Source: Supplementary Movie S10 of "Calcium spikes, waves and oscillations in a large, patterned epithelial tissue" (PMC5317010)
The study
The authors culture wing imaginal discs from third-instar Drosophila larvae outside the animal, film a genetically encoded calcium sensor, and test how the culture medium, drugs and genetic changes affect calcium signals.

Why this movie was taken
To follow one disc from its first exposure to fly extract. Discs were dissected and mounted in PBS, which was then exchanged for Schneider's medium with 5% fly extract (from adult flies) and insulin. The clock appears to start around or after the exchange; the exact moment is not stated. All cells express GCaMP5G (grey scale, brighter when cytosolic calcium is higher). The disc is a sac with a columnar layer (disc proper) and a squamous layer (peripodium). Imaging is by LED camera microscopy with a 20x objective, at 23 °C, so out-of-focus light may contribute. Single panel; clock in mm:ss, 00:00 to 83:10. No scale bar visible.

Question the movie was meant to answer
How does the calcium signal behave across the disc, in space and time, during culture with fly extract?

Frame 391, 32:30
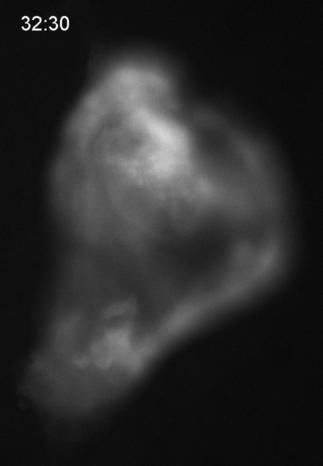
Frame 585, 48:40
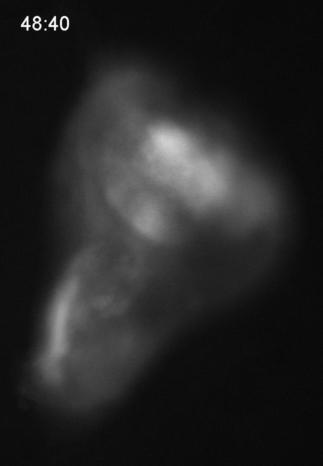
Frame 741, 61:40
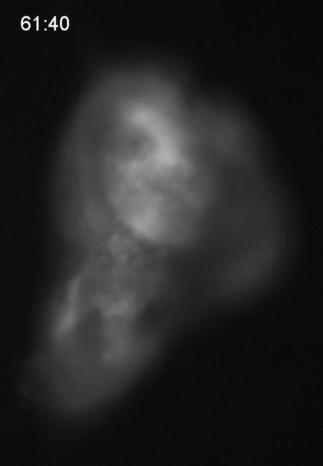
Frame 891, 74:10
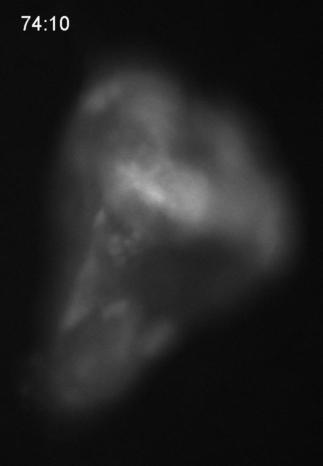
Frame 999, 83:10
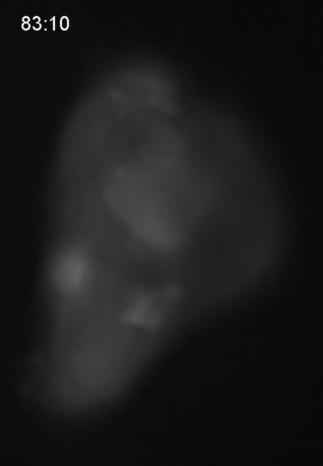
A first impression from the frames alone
An edge signal reaches the notch just before the first notch-started pouch wave. Seen: at 64:00, with the pouch nearly dark, the edge arc is lit from the pouch flank to the disc end and bends inward toward the notch end of the pouch. Pouch cells near the notch end then light at 65:10-65:30 and grow into the 66:20 wave, the first to start on this side. The arc is also lit at 42:40 and 47:30, about 70-90 s before block peaks at 43:50 and 49:00. Inference: edge cells may carry a trigger into the pouch and may have set off the change of initiation side. The earlier notes do not treat this arc as a possible leader. The 54:40 and 59:20 frames show no clear arc, so it is not needed for every wave.

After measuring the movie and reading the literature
Edge signal near a wave start, cause unproven
In one cultured fly wing disc a band of calcium signal at the rim lit up before the first wave that began at a new spot, but it mainly ran away from that spot and did not lead the next two such waves in any consistent way, so a trigger role is unproven.

The cause cannot be settled from this movie: no rim cells were ablated or uncoupled, the light is widefield, and there is one event in one disc.

What is real is the sequence. A rim arc lights from 63:40 to 65:00, and pouch cells near the notch ignite at 65:00-65:30 and become the 66:20 wave. Drift is negligible at that time.

The arc does not behave as a regular trigger. In three of three strong pulses its main travel is from the disc end down the flank, away from the ignition site, though one of them starts mid-arc and also spreads back. Nine arc pulses precede the next notch rise by 0.8 to 4.7 min with no phase clustering (p about 0.3). A time-shift test finds no lead, but it also misses some couplings visible by eye, so it counts only weakly. Two of the three notch-side waves begin as isolated foci with dark tissue between rim and focus.

Evidence in favour of the reader must be stated. In the first notch-side wave, activity did widen inward from the arc, reaching the pouch edge at about 64:50, 20-30 s before the focus fired, and the rim flickered beside the focus. Yet the tissue in between had risen slightly earlier, and no front crosses it. So entry from the rim, or from a disc-end source shared by arc and pouch, is possible for this one wave but not shown.

I first favoured re-ignition of a leftover patch of the previous wave. Measuring all seven waves weakened that: the same patch stayed above rest before three earlier waves that did not switch side, and the focus itself was at rest just before firing. In Movie S1 one of three new waves grew from a remnant and two did not.

The plainest account is therefore a pouch focus that recovers first and fires, alongside rim activity that is only loosely tied to it. Rim arcs appear in three of four other movies, and in the two inspected closely none was seen to start a pouch wave.

The paper reports spread from pouch to hinge, variable origins and a refractory model. Its figures of this disc (Fig 2E-G', Fig 4B-E) do not show the arc sequence. Initiator cells in the pouch were later modelled in PMC8601605. What is left as new is small: one rim pulse before one change of start site.

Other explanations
1) Arc or a common disc-end source seeds this one wave (about 25%; arc alone about 15%). For: order arc 63.9, x=93 64.7, focus 65.2 min. Against: no front across x=108-132, intermediate tissue rose earlier, 0 of 2 later waves.
2) Unextinguished remnant of the previous wave at the pouch rim re-ignites (about 12%). For: strand minimum 67 against rest 46, pouch-left 76 against 58. Against: the strand was also well above rest before 3 other waves that did not change side (minimum 81, 87, 60 before the 43.8, 49.2 and 55.2 min waves; 52 before 60.7), so 'not extinguished' does not mark the side change; and the focus was at rest. In S1, 1 of 3 new pouch waves grew from a remnant, 2 of 3 did not.
3) Peripodial or out-of-focus light makes the inner strand (about 8%). The strand does not follow the arc in time (r = -0.18 over 63:00-65:00), which argues against scatter from the arc but not against another layer.
4) Drift or focus artefact: unlikely.

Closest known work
PMC5317010 (source, opened): same movie; pouch-to-hinge spread and variable origins; its model starts waves where cells leave refractoriness. Left over: a description of one rim pulse preceding one side change.
PMC8601605 (opened, passages): modelled initiator and standby cells in the pouch; fits isolated foci; passages read do not treat the rim.
PMC4980486 (opened, passages): InsP3R- and Inx2-dependent waves in wing discs; passages read report no rim leader.
PMC4445562 (butterfly wing; listing only, not opened). A search for re-entrant waves in Drosophila epithelium gave cardiac papers plus the source.

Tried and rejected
Arc as regular leader: 9 pulses, no phase lock, no lead by shift test (limited power). Arc as fixed-delay tail of the pouch wave: also unsupported (notch leads arc r = -0.04). My own first account, remnant re-ignition, was cut after measuring 7 waves: the strand was above rest before waves that did not switch side. Scatter from the arc as the source of the strand: not supported (r = -0.18). S1 and S7b edge-pouch correlation: weak, broad peaks, few cycles, uninformative.

